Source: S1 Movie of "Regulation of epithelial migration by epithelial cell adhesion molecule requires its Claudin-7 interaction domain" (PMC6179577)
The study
The authors change the level of EpCAM, a surface glycoprotein, in Madin-Darby canine kidney (MDCK) epithelial cells and test what this does to cell spreading, signalling and migration of epithelial sheets.

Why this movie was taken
It compares parental MDCK cells with the Esh1 line, in which EpCAM is depleted by a small hairpin RNA. Cells were plated at confluent density in the wells of a culture insert; the walls were removed after 24 hours, leaving a gap nominally 500 µm wide between sheets. Phase contrast, 10x objective, no fluorescent marker shown. One field spans the gap, with a sheet on the left and one on the right. They are probably one of each line, but no label says so or which side is which. One image every 10 min, overnight; the first was taken about 30 min after wall removal and is called 0 h. No clock or scale bar is printed.

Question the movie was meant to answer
How do the two cell lines compare in their movement into the gap?

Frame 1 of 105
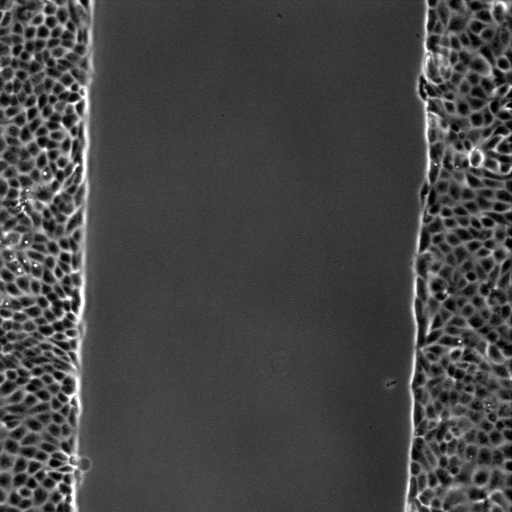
Two MDCK sheets, epithelia of kidney-tubule origin, face each other across bare substrate. Their cells are joined by E-cadherin junctions tied to actomyosin, and they also carry EpCAM, whose influence on adhesion, contractility and signalling differs between tissues. From other work on MDCK, a new free edge releases marginal cells from contact on one side. They extend Rac- and Arp2/3-driven lamellipodia, while cells behind also crawl and pull through their junctions, so the sheet advances as a collective. Because lifting the insert wall frees an edge with little cell killing, the experiment mainly asks how EpCAM loss alters spreading and coordinated advance into free space.

About 30 minutes after release, both sheets are still confined in shape: their margins keep the nearly straight line of the wall, and no broad lamellipodia or leader-cell fingers are evident. The bright phase rim suggests thick, steep edges that have barely begun to flatten. The left sheet is a tight cobblestone of small cells. The right sheet is more mixed, with some larger cells and marginal cells stretched along the edge, perhaps shaped by the wall or by a contractile border. These differences could reflect genotype or local seeding density, so they do not identify the Esh1 line.

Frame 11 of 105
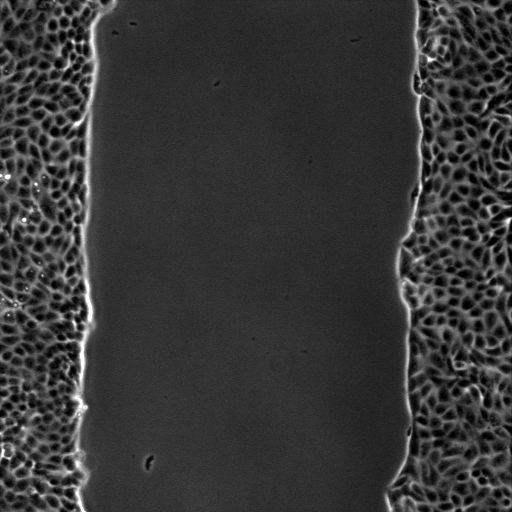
Both sheets are leaving the shape imposed by the wall, but slowly and unevenly, as expected for the lag before collective migration. Over about 100 minutes most of each margin advances by roughly a cell width or less. The right sheet moves further in places. Near its middle a shallow bulge appears within the first half hour and keeps growing, with marginal cells broadening at its front, and a second projection forms lower down. The left sheet gains only small bumps, apart from one at its upper end.

The bulges are probably sites where a few marginal cells have established Rac-driven protrusion and traction. Between them the border stays smooth, with cells flattened along it, so these cells are probably protruding little; a contractile border could contribute, though no actin is labelled. Cells behind the bulge stay joined and change neighbours and shape, so this is a coherent advance. Bright, steep edges persist, without broad thin lamellipodia. The difference between sheets is still too small and local to assign genotype.

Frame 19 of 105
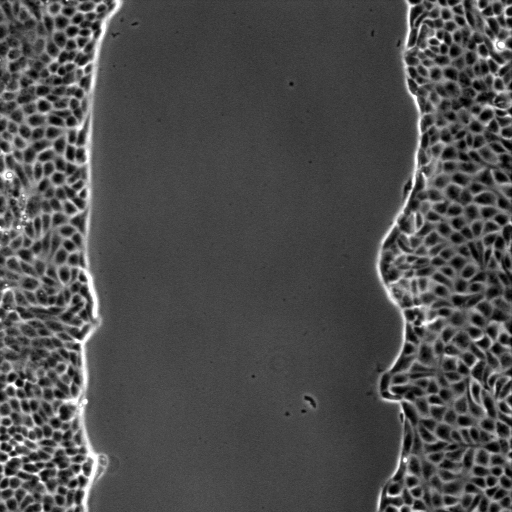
The right sheet is moving from scattered starts to organised outgrowth, while most of the left margin is still held near its original line. Over these 80 minutes the middle bulge of the right sheet advances about another one to two cell widths and broadens. Cells behind its front lengthen toward the gap, as expected if marginal traction is passed back through junctions, though these cells may also be crawling themselves. A second, narrower projection emerges lower down about halfway through the interval and soon rivals the bulge, with elongated cells trailing behind it. It resembles an early leader-led finger. Between the two, the margin barely moves and becomes a smooth concave arc. Tension along such an arc would pull it forward, so its lag more likely means weak protrusion and traction there.

The left sheet is not inert: behind its mid-height bump, several rows of cells align toward the gap, yet the edge gains little, except for a small bump low on the margin. The aligned cells are probably generating or feeling directed tension without yet turning it into advance. The contrast is growing, but genotype remains unassigned.

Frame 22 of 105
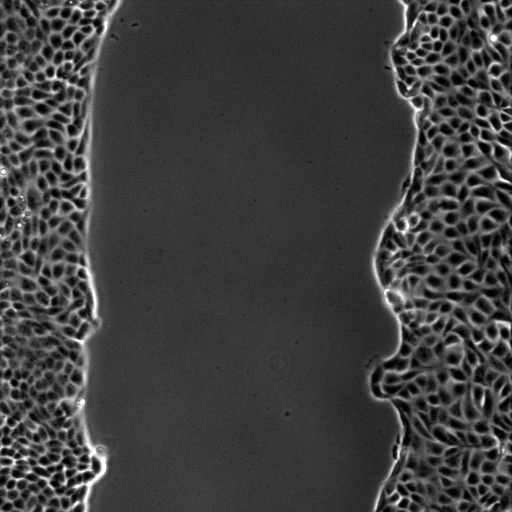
The right sheet keeps adding independent outgrowth sites rather than advancing as one front. Near its upper end a nearly straight stretch of margin swells over these 30 minutes into a third projection, gaining about one cell width. Several rows of cells stay packed behind it, so it is a group advance. The lower finger gains over half a cell width, while the middle bulge slows to a fraction of one, so the lead is shifting between sites. The border above the bulge still lags, with thin cells lying along it and probably protruding little.

The sheet also proliferates while it moves. Just behind the bulge's upper shoulder a rounded cell divides into two small bright daughters, and another cell rounds up on the lower flank, possibly entering mitosis. One division adds too little area to drive this half hour of advance; movement and stretching of existing cells must dominate here.

The left margin stays mostly stalled, but its lowest bump now pushes out by over half a cell width, so this sheet can protrude too. Genotype remains unassigned.

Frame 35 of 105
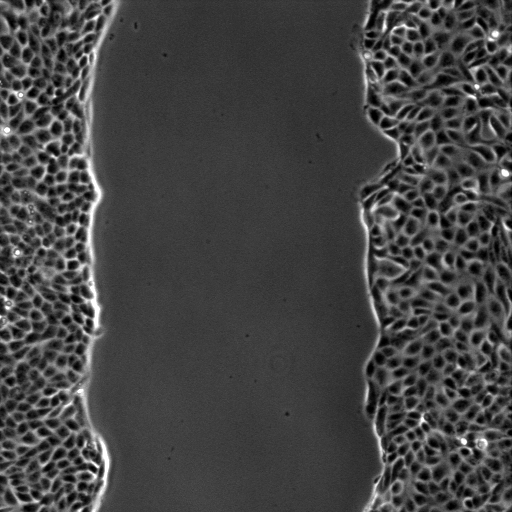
The right sheet is turning separate outgrowths into a broader collective front, because the lagging margins catch up while the early leaders slow. Over these 130 minutes the middle bulge and the lower finger each gain well under a cell width at their tips. Meanwhile the bulge's upper shoulder advances up to about three, and the margins on either side of the finger one to two, leaving the finger a low swelling. Leadership is therefore short-lived. Its trailing elongated cells give way to polygonal ones, suggesting directional tension there has eased. Tension along the concave margins probably helps fill them, alongside crawling. The upper projection gains about two and a half widths and widens, so a deep notch remains between it and the bulge. The cell that had rounded on the bulge's lower flank flattens within 20 minutes without clear daughters, so it gives no evidence of a second division.

The left margin remains mostly stalled, with one new mid-height bump of about a cell width and a broader lower one. Yet cells many rows behind its stalled upper half drift gapward by about one width, so they are probably crowding toward an edge that does not yield. The difference in advance is now sheet-wide, but genotype remains unassigned.

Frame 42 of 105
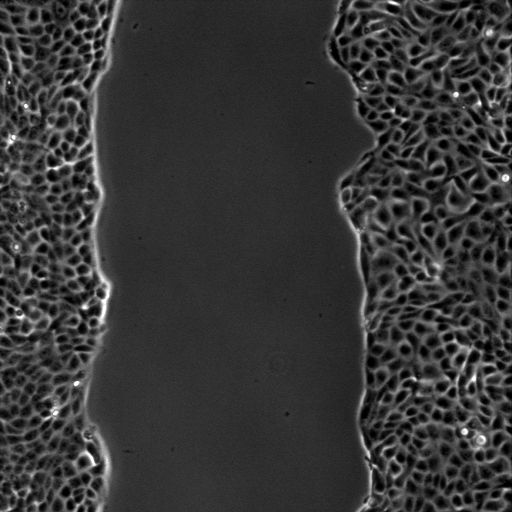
The right sheet's advance is now concentrated in its upper half. Over these 70 minutes the upper projection gains about two cell widths at a steady pace and the bulge's shoulder about one and a half. The deep notch between them moves forward with them but hardly becomes shallower, whereas the shallow recess above the former finger fills almost flush. This qualifies my view that concave edges catch up: deep notches may need more than edge tension, since their flanks keep moving too. Thin cells lie obliquely along the notch's lower flank, probably stretched toward the shoulder. Behind the front some cells look larger and elongated, but average packing in the sheet hardly changes, so spreading can account for little of the advance.

Deeper in, cells converge radially on a bright point, possibly a rosette closing around an extruded cell.

The left sheet gains about a cell width at its upper margin and at mid-height, but elsewhere mostly well under half. Its small, packed cells still protrude only locally. Genotype remains unassigned.

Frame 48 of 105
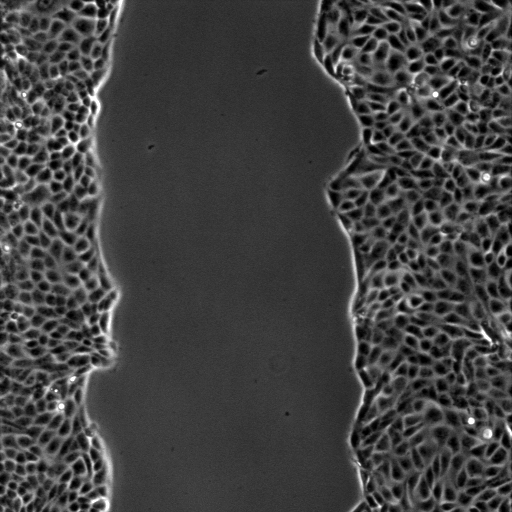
The right sheet's advance now reaches along most of its margin, though the upper half still leads. Over these 60 minutes the upper projection gains about one and a quarter cell widths and the bulge's shoulder nearly one. Much of the lower margin gains about half to two thirds, and the recess within it hardly moves. The deep notch travels forward at a similar rate to the shoulder without filling. Cells many rows behind the upper half come gapward by about one width as well, so the notch's base is probably carried by a moving tissue and not only pulled by its neighbours. Just behind the shoulder, one marginal-zone cell spreads into a large flat triangle, so individual cells can spread alongside migration. The radial convergence deeper in has dispersed, as a transient rosette would, though extrusion remains unproven.

The left sheet makes its strongest local outgrowth so far: below mid-height a blunt projection gains about one and a half cell widths at most, with elongated cells aligned behind it, suggesting a small group pulling together. The margin immediately below stays put, leaving an abrupt step, so this push has not spread sideways. Most of this sheet still lags; genotype remains unassigned.

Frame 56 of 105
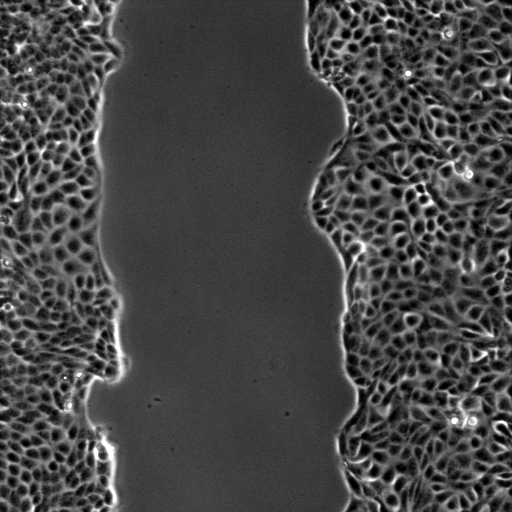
The right sheet is moving as a connected tissue, with cells well behind the margin carried along too. Over these 80 minutes its shoulder gains a little over one cell width, while much of the lower margin gains half to one. Bright round bodies riding on the sheet many rows back drift steadily toward the gap by about one to two widths. Near the top, the cells behind come forward more than the blunt projection's tip, and small cells crowd behind it; inner cells are therefore probably crawling actively, not just being towed.

The notch keeps pace and becomes a smoother arc as the shoulder rounds out. The large triangular cell soon narrows and blends among polygonal neighbours, so its spreading was transient and weak evidence for lasting area gain.

The left sheet still advances locally. A small new bump forms near its top, and the lower projection gains about half a width and extends over the stalled margin below, with aligned cells behind. Genotype remains unassigned.

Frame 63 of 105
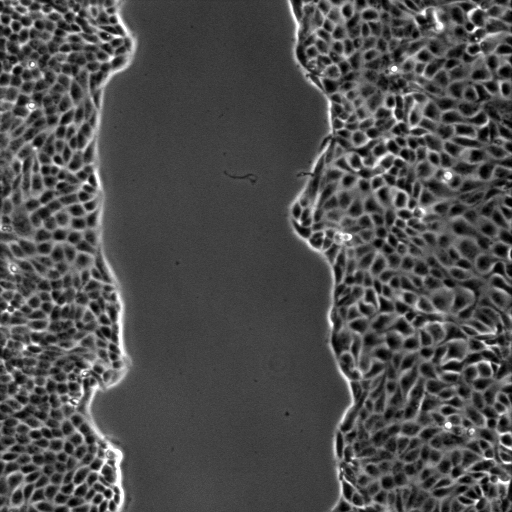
The right sheet keeps moving as a coupled tissue, with pace set regionally. Over these 70 minutes its shoulder gains a little over one cell width and the neighbouring notch about one, while the lowest margin gains well under one. Bright bodies riding many rows back shift toward the gap by similar amounts: about one width behind the shoulder, but much less in the lower part. Inner cells therefore share the regional speed of their front.

The shoulder, which had been rounding out, sharpens to a blunt point. Several cells along its upper flank stretch into long strips parallel to the edge, probably loaded by tension between the advancing tip and the notch. On its lower flank a long-rounded cell becomes two bright lobes, probably a division, though blebbing death is possible.

In the left sheet the upper bump broadens and gains about one width, with elongated cells behind it. The lower projection nearly stalls and its trailing cells become less aligned, suggesting that directional pull there has eased. The long margin between them stays put. Genotype remains unassigned.

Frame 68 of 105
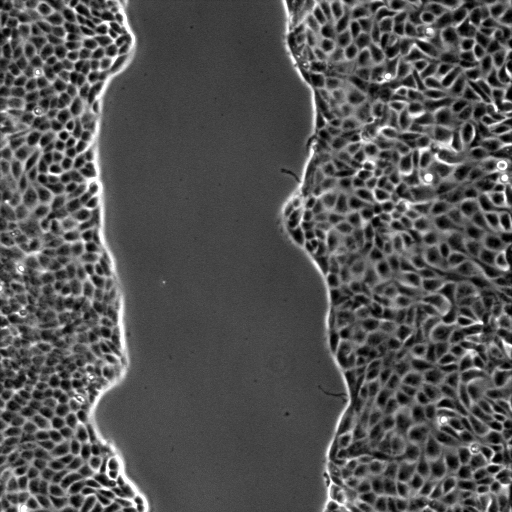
The right sheet is now filling its deep notch. Over these 50 minutes the notch gains about one cell width, clearly more than the shoulder tip's two thirds. A bright body several rows behind moves as far or further, and the cells around it come forward by a similar amount, so inner cells are probably crawling into the recess while edge tension helps pull it forward. The strip-like cells along the shoulder's upper flank shorten and blend in, as expected if stretch there eases. On the lower flank, the bright lobes give way within about 30 minutes to a single round cell, which then flattens back into the sheet. That disfavours death by blebbing, but no clear pair of daughters appears, so division is unproven.

The left sheet makes its fastest local outgrowth so far: at its lowest visible margin the edge steadily gains nearly two cell widths, with elongated cells pointing gapward behind it. Yet its upper bump, long middle margin and older projection hardly move. Bodies riding on the interior still drift gapward by up to about half a width, so cells may be crowding behind an edge that restrains them; the sheet is not immobile. Genotype remains unassigned.

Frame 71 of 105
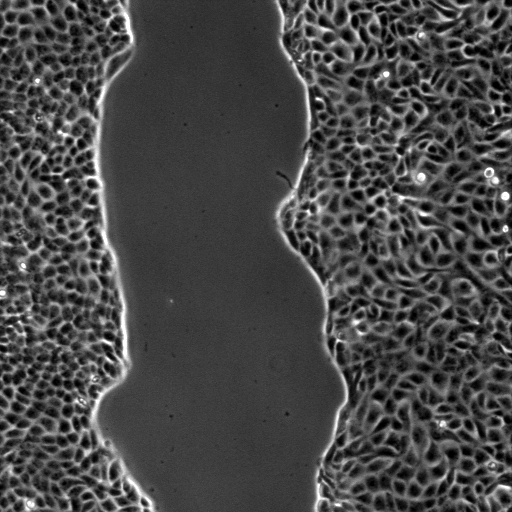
The right sheet is being supplied from behind faster than parts of its front advance, so cells are probably crowding behind the shoulder. Over these 30 minutes most of the upper margin and the notch gain a little under half a cell width, and the shoulder tip less. Bright bodies riding many rows behind the shoulder move gapward by about half to nearly one width. Small cells pack around a convergence point between them and the tip, which fits active inner crawling rather than towing alone. The lowest margin, slow earlier, now gains about two thirds of a width. Just above it the recess barely moves, and many cells behind it lie along rather than toward the edge, so directional drive is probably poorly aligned there.

The left sheet's lowest outgrowth gains another half width. On its stalled upper bump, one marginal cell spreads along the lower flank without advancing the tip; the middle margin stays put. Genotype remains unassigned.

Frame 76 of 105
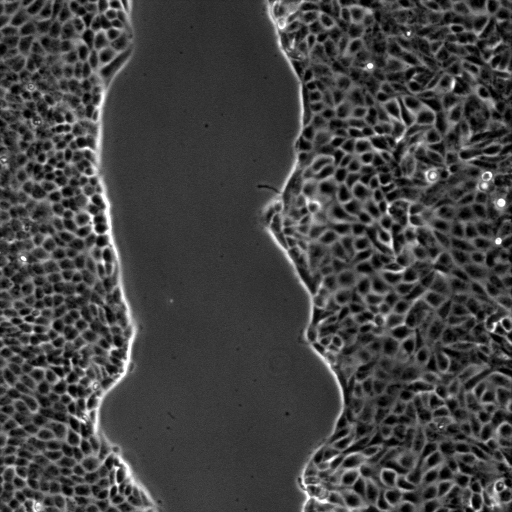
The right sheet is feeding its rear cells into a slow middle zone while its front pulls ahead. Over these 50 minutes cells many rows behind the shoulder still come gapward by roughly two thirds to one cell width, slowing toward the end. Cells midway gain only about a third, and the shoulder tip gains nearly one. The tissue is therefore being compacted midway and stretched nearer the front. The tip's rim loses its crisp bright edge, probably because tip cells are flattening into a thin lamellipodium. Bright bodies riding on the sheet do not report this faithfully: some lag, and one slips backward abruptly while the cells around it do not.

Midway, cells fan around two persistent bright vertices, possibly rosettes from this crowding, local contraction or extrusion; none is proven. The lower shoulder flank and the lowest margin each gain about one width, with elongated cells trailing the latter. The recess between them barely moves and deepens, so edge tension alone is not filling it.

In the left sheet, the formerly stalled margin just above the older projection bulges by over half a width, but the lowest outgrowth has slowed. Its advance remains local and intermittent; genotype remains unassigned.

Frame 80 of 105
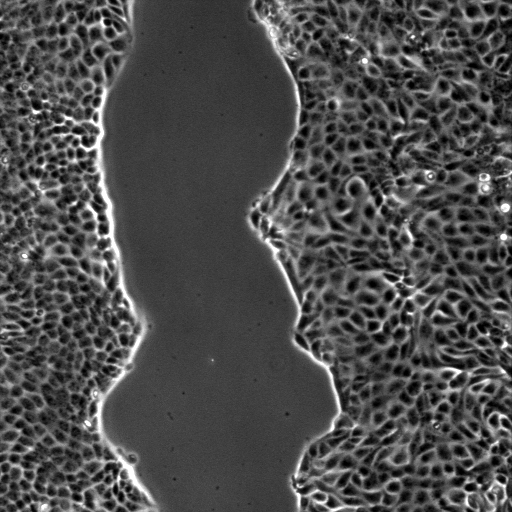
The right sheet's front is pulling away from its interior. Over these 40 minutes the shoulder tip, its lower flank and the uppermost margin each gain about one cell width, yet bright bodies riding deep behind the shoulder stay put or drift slightly backward. As tracers they are imperfect, but most cells there follow by only about a quarter of a width, so the cells between must be spreading, stretching or rearranging. Elongated cells still fan out behind the tip, as expected if a few leaders exert traction on followers.

Midway into the sheet, cells draw together around a new bright point, which becomes a clear star only in the last 10 to 20 minutes. Local contraction or an extrusion could produce it. The notch and lower recess gain only about a third of a width, so filling has paused.

In the left sheet, leadership changes hands. The bulge that arose just above the older projection gains nearly one width and becomes the main projection, while the older corner hardly moves and is absorbed into its lower flank. Most other margin barely moves. Behind the stalled upper stretch, a strip of small cells running inward acquires brighter borders, probably from crowding or contraction. Genotype remains unassigned.

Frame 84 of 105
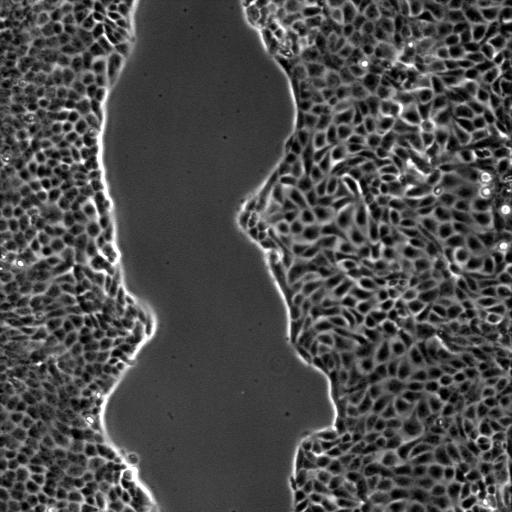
The right sheet keeps extending ahead of its interior. Over these 40 minutes the shoulder tip gains nearly one cell width and its lower flank slightly less, absorbing a small marginal spur, while bodies riding many rows back hardly move gapward. Cells midway now follow by about half to four fifths of a width, so the pull has spread inward, but those beyond must still be left behind by stretching or rearrangement. Behind the shoulder a hook-shaped cell narrows and neighbours curve around it, so local flow includes shear or rotation as well as forward pull. The notch and recess gain only about a quarter to a third of a width.

The star noted last time shrinks to a faint cluster, while new bright convergence points form higher in the sheet within 20 minutes. That turnover favours brief local contractions, though extrusion is not excluded.

The left sheet's main projection pushes out up to another full width, with small cells packed or elongated behind it. Most other margin stays put, and the bright-bordered strip fades within about 20 minutes, so that crowding or contraction was transient. Genotype remains unassigned.

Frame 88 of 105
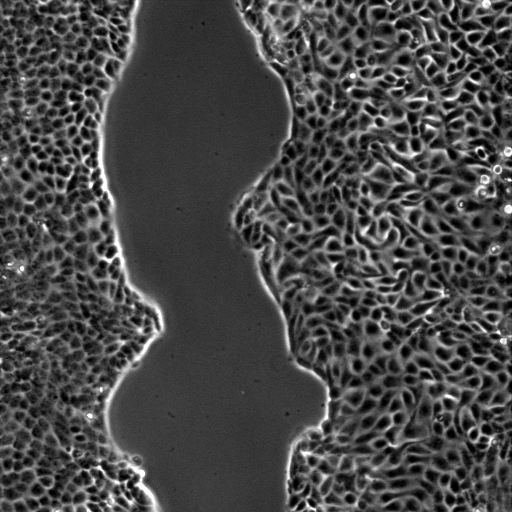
The right sheet's front evens out for now: the leading tip slows while its lower flank and the lower recess catch up. Over these 40 minutes the shoulder tip and the lowest margin each gain about a third of a cell width and the notch a quarter, the lower recess about half, and the lower shoulder flank most of one.

The interior is surging into this slowing front. Midway behind the shoulder, cells move gapward by about three quarters to more than one width, faster than the tip, and only the rows furthest back lag, catching up near the end. A small bright body there drifts backward by nearly two widths while the cells around it go forward, so it is probably sliding over the sheet and not marking a backward stream. The hook-shaped cell thins and fades, and neighbours bend into tight curls between the fast middle and the slower front, probably buckled by compaction with some shear. The bright convergence points noted last time disperse or dim, again favouring transient contraction.

In the left sheet only the main projection gains clearly, about half a width, and it becomes more pointed; most other margin is nearly static. Genotype remains unassigned.

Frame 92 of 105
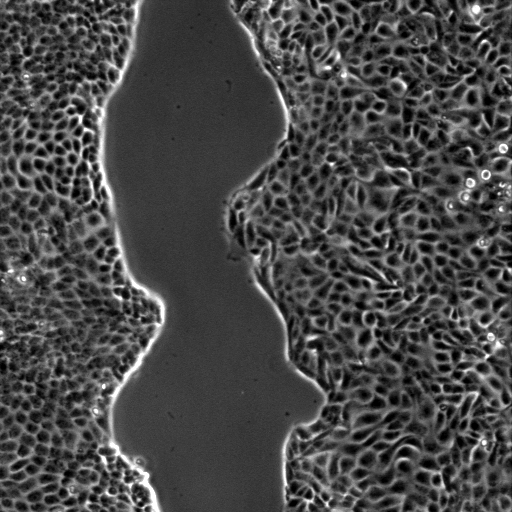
The right sheet's forward surge has passed to its rear. Over these 40 minutes cells many rows behind the shoulder, and the bright bodies riding on them, move gapward by about two thirds to one cell width, while cells midway, which surged last time, slow to about a third or less. The shoulder tip gains only about half a width. The supply is thus reaching the front in pulses, whether by active crawling, towing or both, and cells are probably packing midway. The tightly curled cells behind the shoulder open within about 20 to 30 minutes into more polygonal neighbours as the surge through them ends. At the tip, marginal cells lie along the edge and ragged thin protrusions extend beneath them, probably lamellipodia. The notch gains little, and the lower recess narrows from its flanks while its base gains about a third of a width.

In the left sheet the main projection's tip stalls and turns blunt as both flanks fill by roughly a third to half a width or slightly more. The upper margin remains nearly static, so its advance is still local. Genotype remains unassigned.

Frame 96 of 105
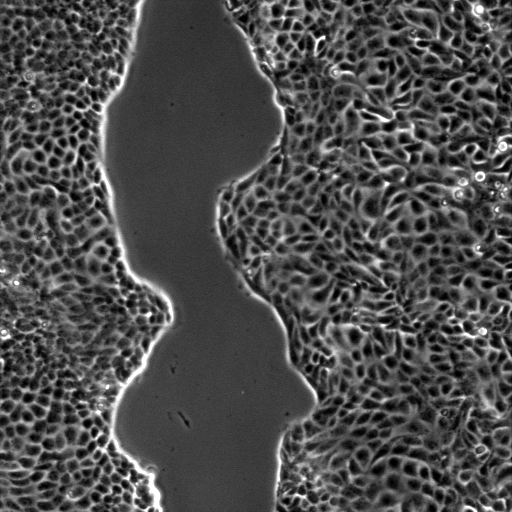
The right sheet is filling in behind its earlier protrusions. On the lower shoulder flank, the ragged thin extensions persist for about 20 minutes, then give way to a smooth, bright edge as the flank gains nearly a cell width. Cell bodies have probably moved onto lamellipodia that were already anchored. The shoulder tip, lower recess and lowest margin gain about half to two thirds of a width, and the notch about a third.

Most bright bodies riding deep in the sheet still move gapward, by a third to half a width, so interior and front remain coupled. The coupling is uneven, however: behind the shoulder, cells bend into a long arc over larger neighbours, while lower down a fan of narrow cells extends into a seam. Local shear or contraction could cause either. The fan's persistence shows that not all convergence points are brief.

The left sheet's main projection resumes, gaining half a width and narrowing, while its upper margin stays nearly static. Genotype remains unassigned.

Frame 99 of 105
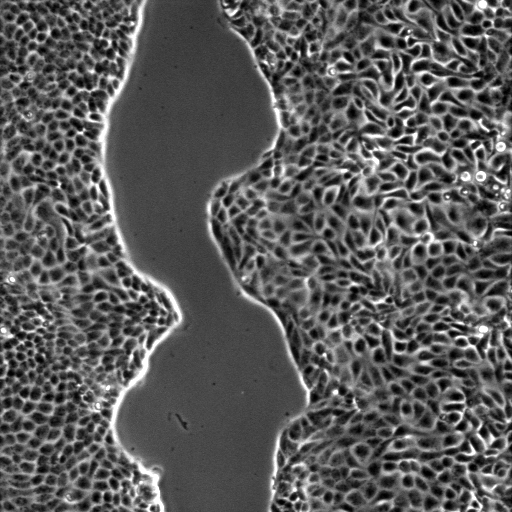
The right sheet's front again gains ground without matching movement far behind it, so the coupling noted last time has loosened. Over these 30 minutes the shoulder tip, its lower flank and the lower recess each gain about half a cell width. Bright bodies riding many rows back stay almost still or slip slightly backward, and the cells behind the shoulder hardly move either, so cells between must be spreading, stretching or rearranging.

Strain there is being redistributed. The long arc behind the shoulder breaks up within about 20 minutes into shorter, wavy cells, consistent with relaxing shear. A small bright round body appears beneath it, possibly a cell being extruded or rounding for division. The fan's narrow cells shorten, although its seam persists.

The left sheet's main projection gains just over half a width and sharpens, with elongated cells aligned behind it. Farther inside, cells bend into a new curl while the upper margin stays static, so movement within the sheet is not all becoming advance. The two sheets still have not met; genotype remains unassigned.

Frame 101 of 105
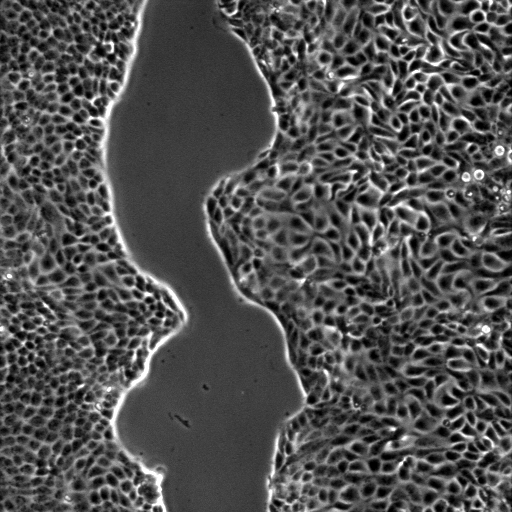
The right sheet keeps creeping forward while strain within it relaxes. Over these 20 minutes the shoulder tip gains about a third of a cell width, and the notch and lower recess about a quarter. Bodies riding many rows back behind the shoulder stay nearly still, and cells between them and the shoulder even slip back by up to half a width. The front and these cells are moving apart, as a partial recoil would produce, so the rows between must be stretching or rearranging. The wavy cells left from the arc shorten into more polygonal neighbours, while a stationary rosette nearer the shoulder persists with broad, petal-like cells. Here too, not every convergence point is brief.

The small bright round body noted last time disappears within 10 minutes, with no clear pair of daughters, which weakens the division reading. Dark specks later lie near its place and could be remnants of an extruded cell, but extrusion is unproven.

In the left sheet the main projection steadily gains about a third to half a width and stays pointed, while the upper margin is static. The inner curl disperses, so that shear was transient. The sheets remain apart; genotype remains unassigned.

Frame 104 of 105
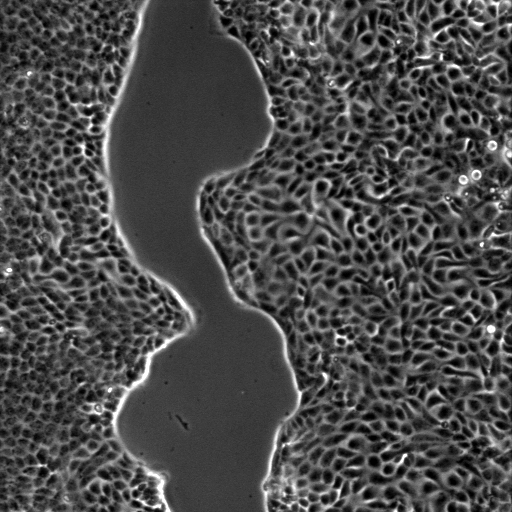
The right sheet's interior is moving unevenly again while its front keeps advancing. Over these 30 minutes the shoulder tip gains about half a cell width, and the lower recess and the notch each about a quarter. Many rows back, cells high in the sheet stream gapward by about one width, whereas those behind the shoulder stay nearly still. A bright body there drifts backward by about half a width, but the cells around it do not, so it is probably sliding. Small cells in the zone between the stream and the still region bend into tight curls within the last 10 to 20 minutes, as expected if shear buckles or rotates them, although local contraction could contribute. The rosette I called stationary is not stable: its petal-like cells stretch and curve around a displaced convergence point.

The left sheet's main projection gains just over half a width and stays pointed, while its upper margin remains static. The narrowest bare space shrinks as both sides approach, but they have not met. The right sheet's advance remains broad and the left's local; genotype remains unassigned.

